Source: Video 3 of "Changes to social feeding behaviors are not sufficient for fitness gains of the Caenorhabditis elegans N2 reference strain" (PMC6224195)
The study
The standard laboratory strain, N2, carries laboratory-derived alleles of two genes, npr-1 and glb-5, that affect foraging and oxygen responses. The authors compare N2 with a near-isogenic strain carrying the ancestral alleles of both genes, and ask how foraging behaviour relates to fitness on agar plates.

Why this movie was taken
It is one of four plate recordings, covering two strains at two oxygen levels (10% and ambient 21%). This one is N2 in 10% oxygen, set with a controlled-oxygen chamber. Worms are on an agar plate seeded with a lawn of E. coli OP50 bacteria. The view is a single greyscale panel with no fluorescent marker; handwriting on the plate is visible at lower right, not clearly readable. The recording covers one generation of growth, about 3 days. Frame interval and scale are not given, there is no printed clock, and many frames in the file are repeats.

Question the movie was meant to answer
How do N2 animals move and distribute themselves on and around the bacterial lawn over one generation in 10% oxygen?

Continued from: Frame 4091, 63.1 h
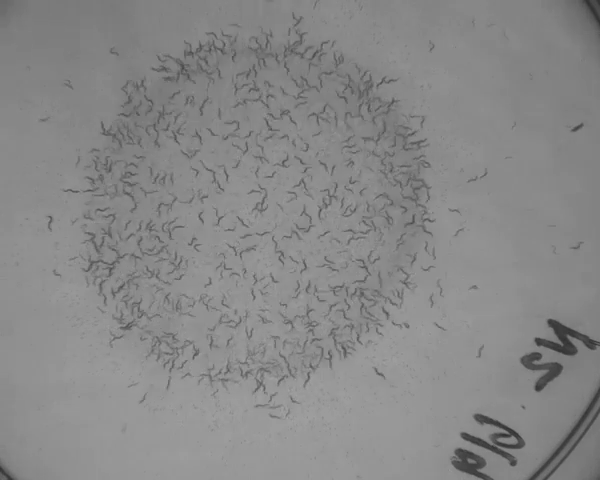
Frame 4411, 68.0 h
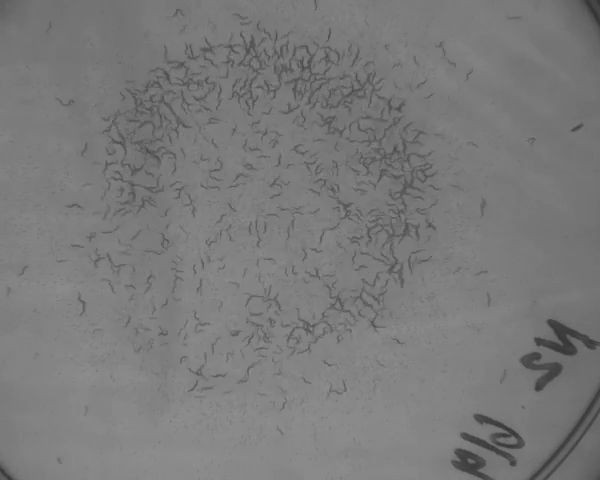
The worms are now losing one sector of the crowded belt, probably because its bacteria are running out. Through 65.5 h they form a nearly complete ring around a sparse centre, which partly refills by 66.3 h, supporting continued traffic across thin food. The lower-left arc then thins by 67.2 h and holds only scattered worms by 68.0 h, while worms crowd the upper and right belt and spread inward from it. Haze dims that flank, but individuals there remain distinct, so the loss is probably real.

This weakens my view that worms do not abandon depleted ground: that may hold for the centre, but this arc has not refilled. Worms probably leave spent patches and slow where bacteria remain, though remaining food is not directly visible.

Touching worms now form chains and loops in the dense arcs. Shared food could crowd them despite strong NPR-1 restraint, and no single compact clump forms. Stragglers surround the lawn without a mass exit.

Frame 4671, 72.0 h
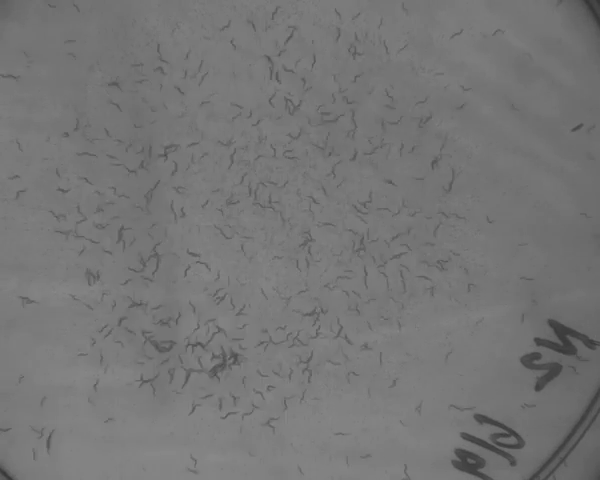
The worms have probably eaten the last substantial bacteria, so the feeding belt collapses and they disperse in search of food. The belt fails sector by sector: at 68.7 h its left and lower parts thin while worms pack the upper and right arc, and by 69.3 h only that arc is dense. It then breaks up quickly, spilling inward at 70.0 h and largely scattering by 70.7 h. By 72.0 h no ring remains; about a quarter of the worms' visible area lies beyond the former border, up from a tenth at 68 h, with some far out on the agar.

This order fits worms gathering on shrinking food, then losing the signals that slow and retain them. In other work, food loss triggers local turning before wider roaming. Loss of bacterial respiration may also remove any oxygen gradient favouring the belt.

Worms re-enter the lower-left sector from about 70 h, so my 68.0 h reading of lasting abandonment was premature. By 72 h the lower side is the most crowded, about twice as dense as the upper arc that held the last pack, and it includes a loose tangle. Residual food or joint movement could explain this swing; in other work even N2 can swarm once nearly all food is gone (PMC6522220). Without lasting compact clumps, strong NPR-1 restraint still fits.

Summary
*C. elegans* turns bacteria into growth and offspring, and the growing brood consumes the food that holds it in place. Four adults forage singly and spend about a fifth to a third of their time off an apparently plentiful lawn, from the first minutes on. Small moving larvae appear from about 9 to 10 h, and dozens are clear on the agar by 21.4 h. Between about 33 and 40 h some leave the agar for the lawn. From 40 to 49 h animals resolved on the lawn rise from about 140 to 320 while the agar count barely changes, so growth into view and hatching probably supply most of the gain. Grazing is evident by about 52 h, as the interior thins, and the rim then fades, lower side first. By 61.5 h worms crowd a broad outer belt around a sparser centre, yet still trade places within minutes. The belt fails sector by sector from about 66 h and scatters by 70.7 h, and crowding then shifts to the side that emptied first. At 72.0 h about a quarter of the worms' visible area lies beyond the former lawn. Haze limits counts, and most individuals cannot be followed.

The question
The movie answers the distribution part fairly clearly and the movement part only partly. N2 worms in 10% oxygen forage mostly as separate individuals across the lawn, with long stays on bare agar (0–49.2 h; see 0.0, 3.4 and 39.6 h). Hundreds later concentrate in a broad outer belt (61.5 h), exchange continuously (62.7–63.1 h), then disperse as food runs out (70.7–72.0 h). Touching chains and small tangles occur, but no compact clump persists. Images several minutes apart leave crawling speeds unknown. The companion plates show what the pattern can mean. The ancestral-allele strain packs into dense border clumps at 21% oxygen but largely spreads out at 10%, and N2 at 21% looks much as here. So the lack of clumping on this plate fits NPR-1 restraint but cannot by itself be separated from mild oxygen. With one plate per condition, no link to fitness can be drawn.

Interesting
1. Adults leave an apparently full lawn within the first quarter of an hour and stay off for up to an hour or more, before any offspring are visible. In other work excursions last a minute or two (PMC10752585). This could be spontaneous exploration, handling stress or a response to lawn quality. The exits are certain, their cause is not. Tracking adults from several transfer methods on fresh and aged lawns, with egg laying prevented in some, would separate these.

2. N2 adopts a crowded outer belt once grazing is evident (about 60–66 h). The companion plates of N2 at 21% and the ancestral strain at 10% form a similar belt late on, so it needs neither 10% oxygen nor the N2 alleles. Uneven food is the likelier cause, with local oxygen an alternative. Fluorescent bacteria, oxygen microsensors and artificially uniform or rimless lawns could test it.

3. The belt collapses sector by sector (66–70.7 h), with worms packing the remaining arc. Crowding on the last food could accelerate its loss, a positive feedback, or the pack could be moving together, since N2 can swarm when food is nearly gone (PMC6522220). The sequence is clear and both explanations are guesses. Replicate plates with mapped bacterial density, and local re-feeding, would show whether worms follow food.

